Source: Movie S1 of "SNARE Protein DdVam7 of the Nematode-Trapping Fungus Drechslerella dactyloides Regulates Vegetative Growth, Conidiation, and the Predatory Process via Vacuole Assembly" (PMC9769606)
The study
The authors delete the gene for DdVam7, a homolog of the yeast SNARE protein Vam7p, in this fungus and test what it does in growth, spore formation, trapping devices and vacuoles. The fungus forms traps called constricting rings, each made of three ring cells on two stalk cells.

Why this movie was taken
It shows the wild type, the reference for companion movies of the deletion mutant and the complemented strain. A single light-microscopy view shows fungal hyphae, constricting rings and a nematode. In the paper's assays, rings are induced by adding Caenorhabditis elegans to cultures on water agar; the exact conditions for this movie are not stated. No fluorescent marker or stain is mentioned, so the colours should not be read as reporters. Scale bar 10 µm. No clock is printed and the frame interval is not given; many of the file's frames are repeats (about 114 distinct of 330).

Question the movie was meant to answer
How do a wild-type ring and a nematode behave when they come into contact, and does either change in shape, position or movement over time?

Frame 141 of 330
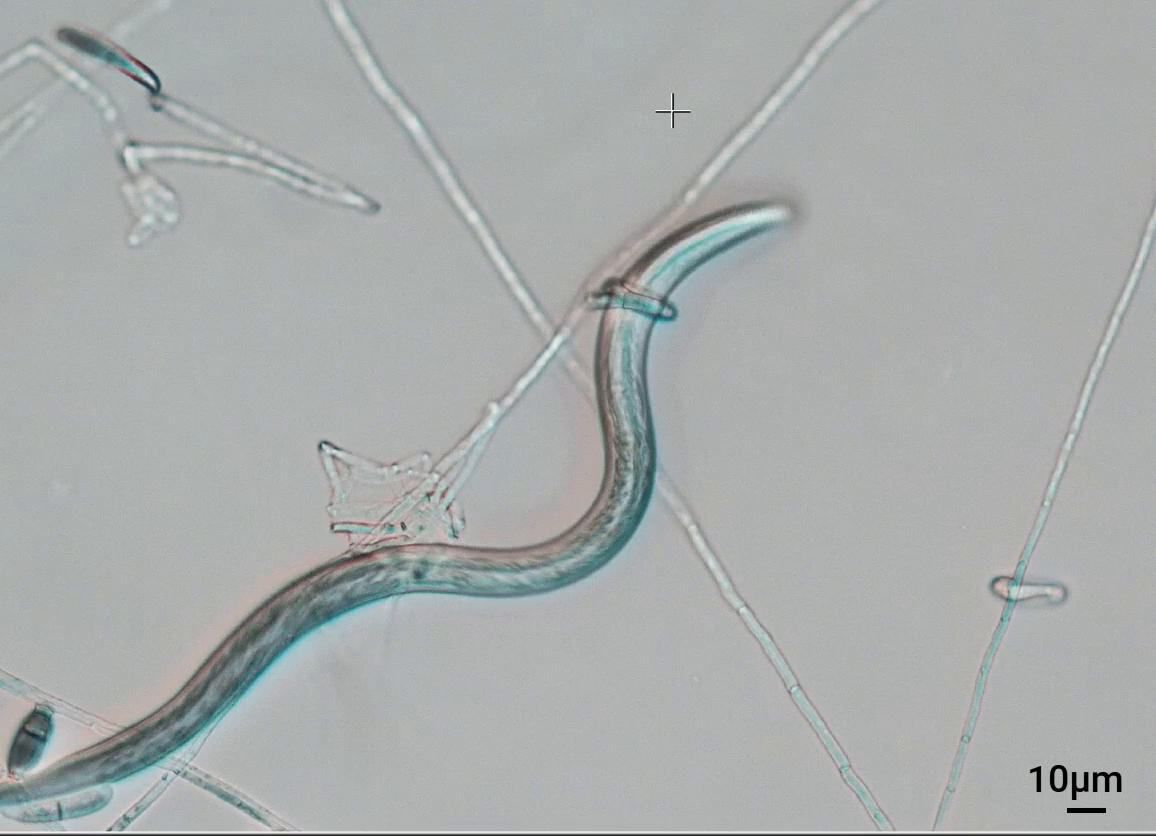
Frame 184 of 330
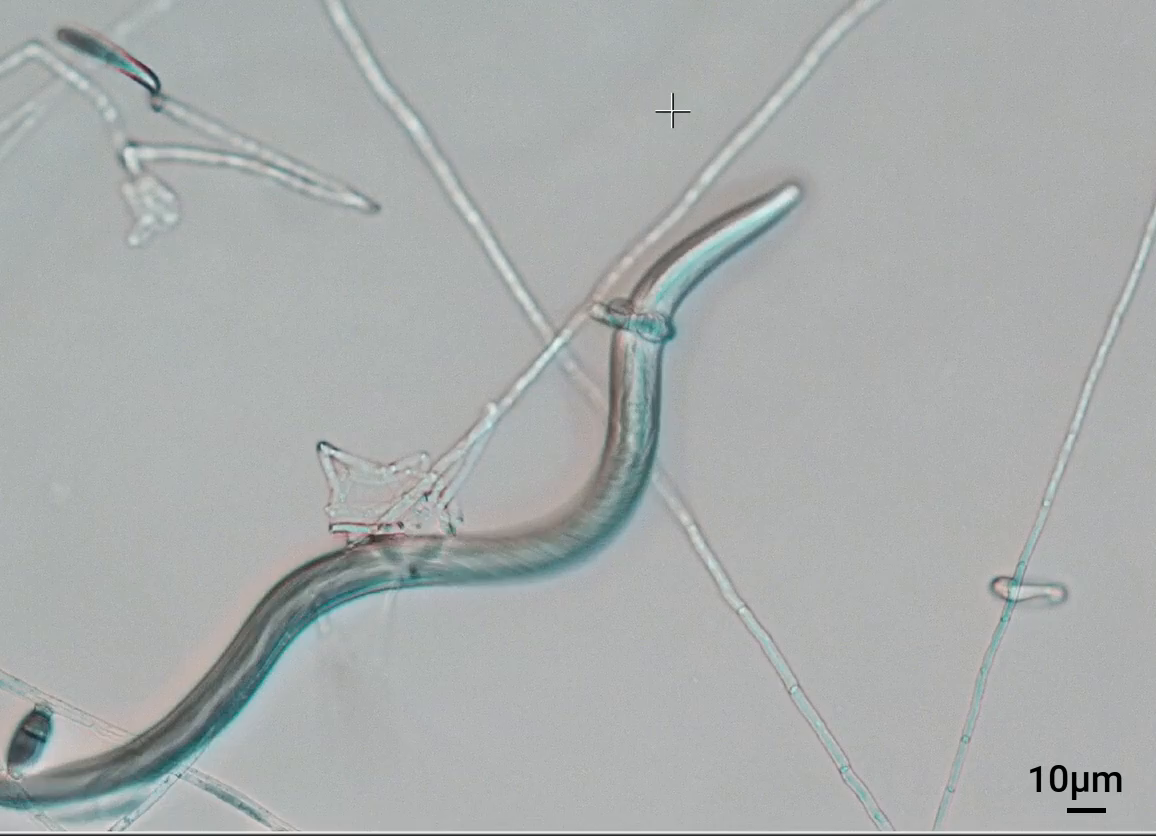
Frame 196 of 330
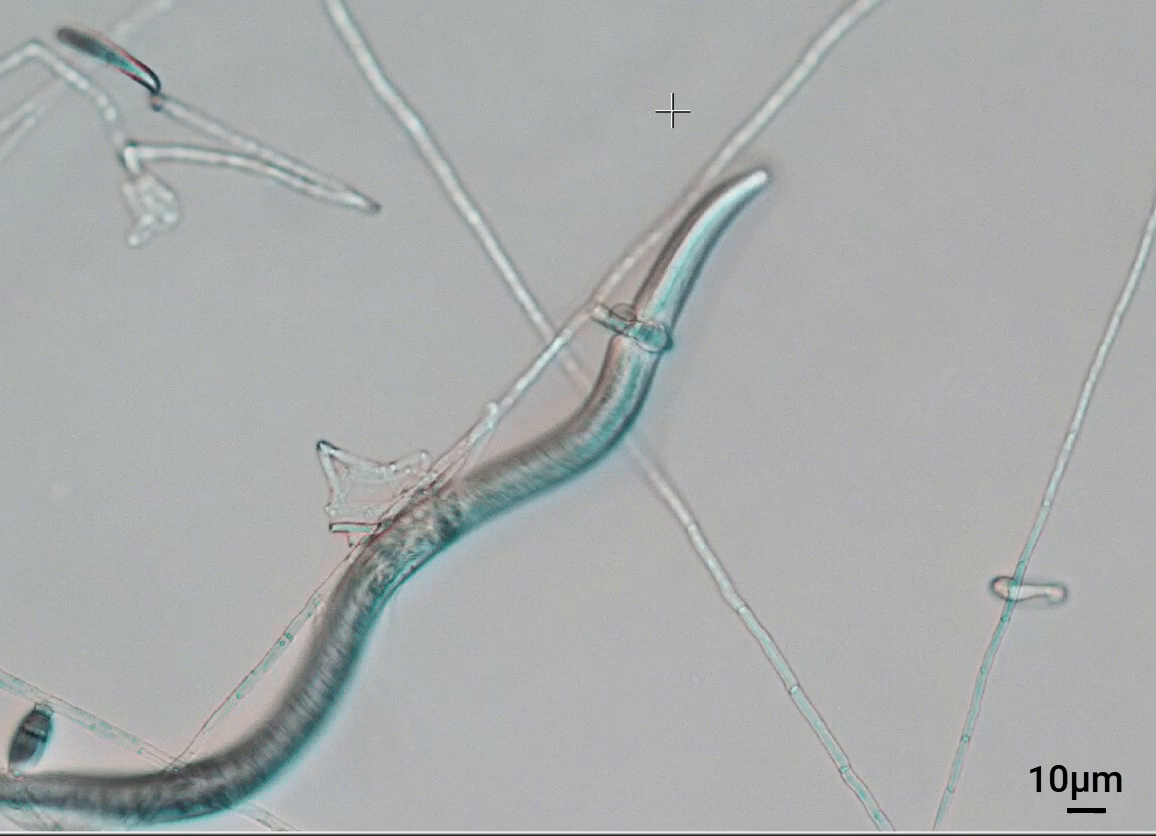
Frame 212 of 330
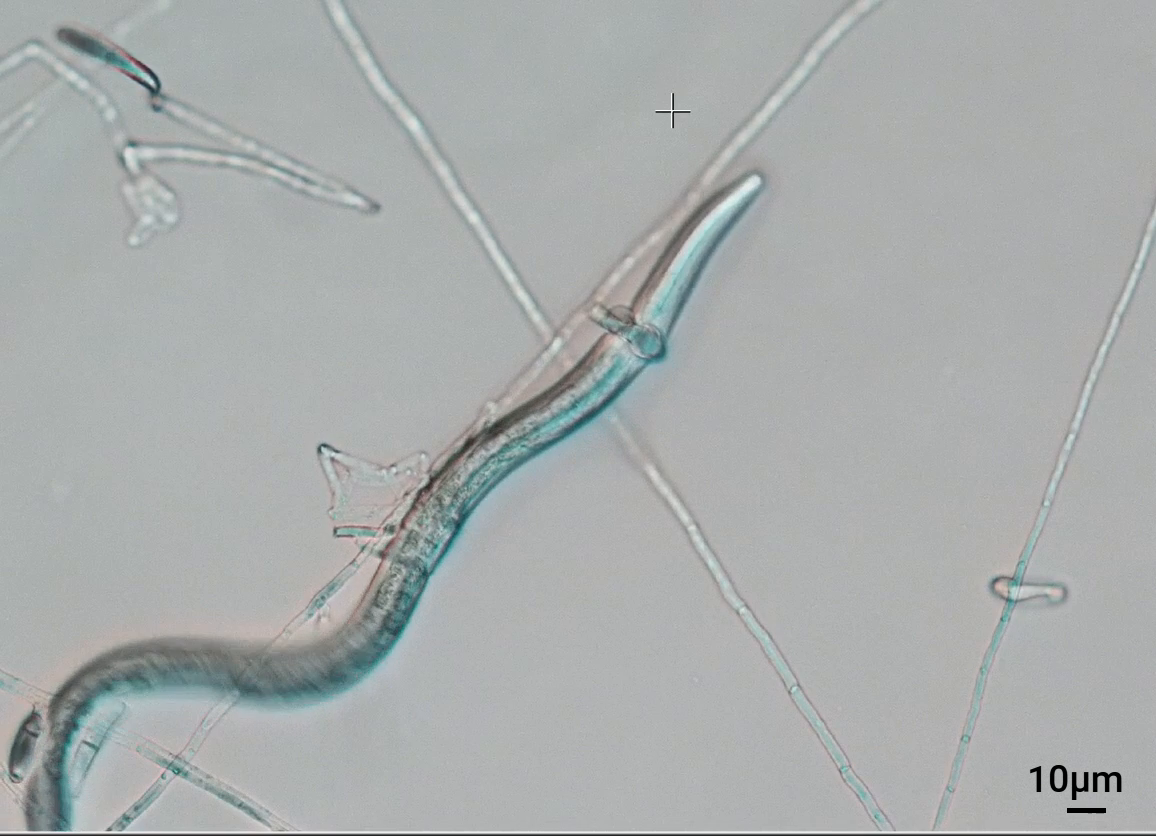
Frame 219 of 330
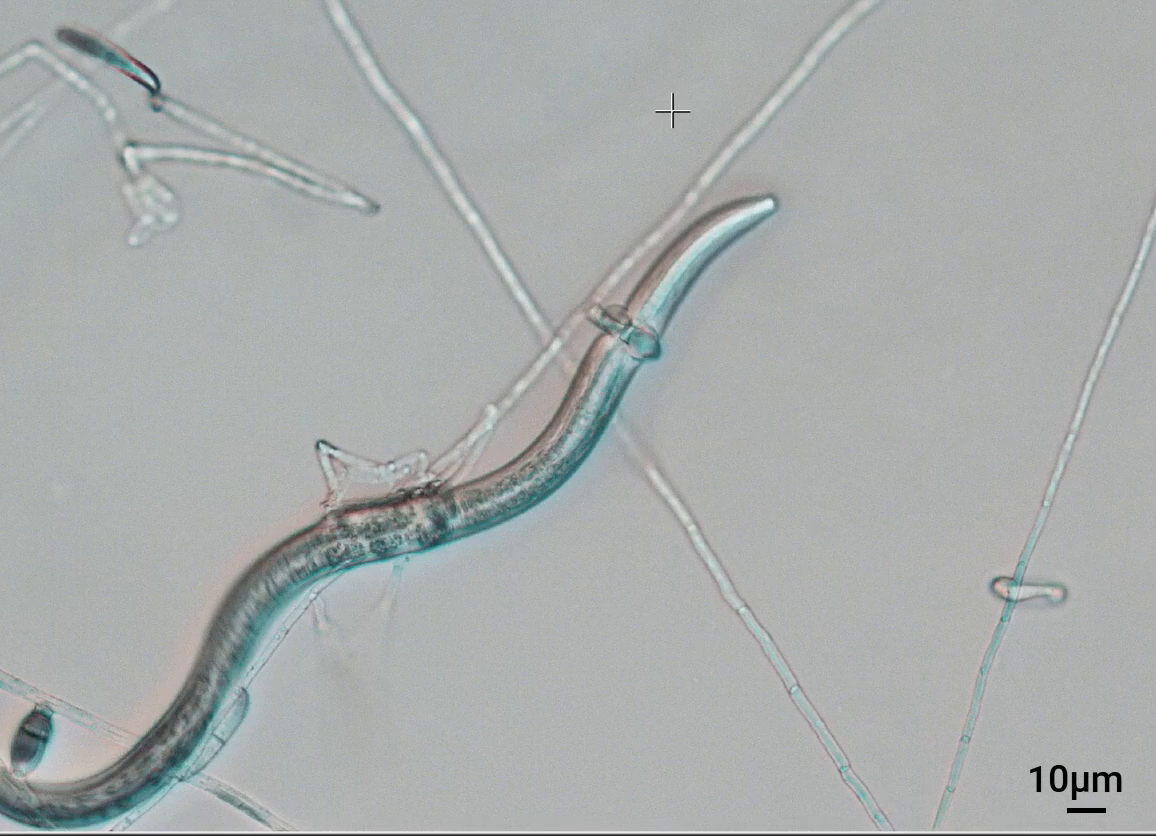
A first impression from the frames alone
The first ring cell to swell is the one the worm does not visibly touch. Before firing, the worm lies toward the stalk side and a gap is visible on the side away from the stalk (about frames 141-169). The first bulge, about frames 171-174, appears at that gap side and closes it. If the trigger is pressure on the inner wall, the pressed stalk-side cell might be expected to respond first. The signal could start in contacted cells and reach a more responsive far cell, or a cell under less outside load could be freer to expand. This is inference: the near-edge-on view could hide out-of-plane contact with the far cell.

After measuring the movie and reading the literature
Trap's far cell swells first; non-contact unproven
In the one capture that can be read, the trap cell away from the stalk swells visibly before the stalk-side part of this fungal noose, but the apparent gap beside the worm is more likely mostly the ring tube seen end-on, so the film does not show that an untouched cell fired first.

What cannot be tested comes first: contact in depth, the time in seconds, and repetition. There is one ring and one capture, and none of the four other movies opened can show the order (S4 and S5 jump from open to closed; S2 shows one readable cell; no clear inflation in sampled S3 frames).

A constricting ring is a noose of three cells that balloon inwards when a worm rubs its inner lining (PMC10651832). The first reader saw the cell away from the stalk swell first, on a side where a gap seemed to part it from the worm.

The order is seen in 1 of 1 readable captures. Images 169, 171, 174, 176, 179, 181 and 184 are separate exposures, not repeats. The far part of the front cell widens from about 16.5 px to 27.6 px (4.3 to 7.1 um) while the band beside its septum and the stalk-side part do not. The stalk-side outline changes only at 179-181, 3-4 images after the loop vanished. Part of the ring is hidden, so an unseen earlier change cannot be ruled out.

The gap is not established. The pale loop starts within about 2 px of the worm's edge in 7 of 7 frames, and an empty ring in the same field shows a similar loop. Before the bulge the worm's extent across the ring rises from 45 to 56 px and the far margin falls from about 16 to 8.5 px. These favour ring tube seen end-on and a worm wedging outwards.

Some measurements go the other way. Face-on rings in S4 and S5 have walls of only 12-15% of ring diameter at their corners, about 9-13 px here, and the far tip probably lies near a corner. A gap of up to 1.8 um at 118-141, or about 1 um at 153-166, is possible. The published lumen, near 15.7 um, is wider than the worm. Loop brightness does not decide. And at 66-112 the worm's outline reached the far end without visible swelling.

Even with a small gap at the tip, the same cell crosses the worm's front, so contact elsewhere is plausible; that is inference. A relay from touched to untouched cells is neither shown nor excluded. The source paper's text, Figs 1-4 and supplement text give no cell order or contact analysis. No cell order was found in the passages of related papers read. What remains is a staggered start in one ring, of modest interest.

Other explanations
1. Small real lumen gap at the far tip (up to 1-1.8 um) while the same cell touches the worm elsewhere, about 25-30%: allowed by thin corners and lumen size; untested.
2. Order only apparent, about 15%: the stalk-side cell is partly hidden and could have swollen unseen before 179; its outline is unchanged to 176.
3. Far cell wholly untouched, fired by relay or low load, about 8-10%: not excluded, but no image shows non-contact and the margin shrinks before the bulge.
4. Ring tilt mimics the bulge, about 3%: only one part of the ring widens.
5. Repeated or spliced frames make the order, about 2%: 171, 174, 176, 179 are separate real images.

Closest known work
Nearest opened: PMC10651832 (passages read), same species: hot water or worms rubbing the inner lining trigger inward inflation within 0.1-1 s; names R1-R3. Same: contact trigger. Left as new: a staggered start between cells in one capture; no order was found in the passages read, and its movies and peer-review file could not be opened.
PMC3924618 (passages read): inner-surface contact said to start G-protein, cAMP/IP3 and Ca2+ signalling; no cell order found.
PMC10607529 (passages read): calcium-uptake knockdown lowers inflation rate; no cell order found.
PMC9322116 (search opening only): Crz1 deletion reduces inflation.
From memory, untested: older work discussed whether the three cells close together or in quick succession; none reachable.

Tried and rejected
My first argument, that the tube's 16-17 px axial height leaves no room for a gap, was withdrawn after the face-on rings showed thinner radial walls at the corners. Loop brightness: first points partly on the dark rim, profile peaks near background; not decisive. S2, S4, S5 as repeats: not readable for order. Lag in seconds: not given. First crop missed the ring.

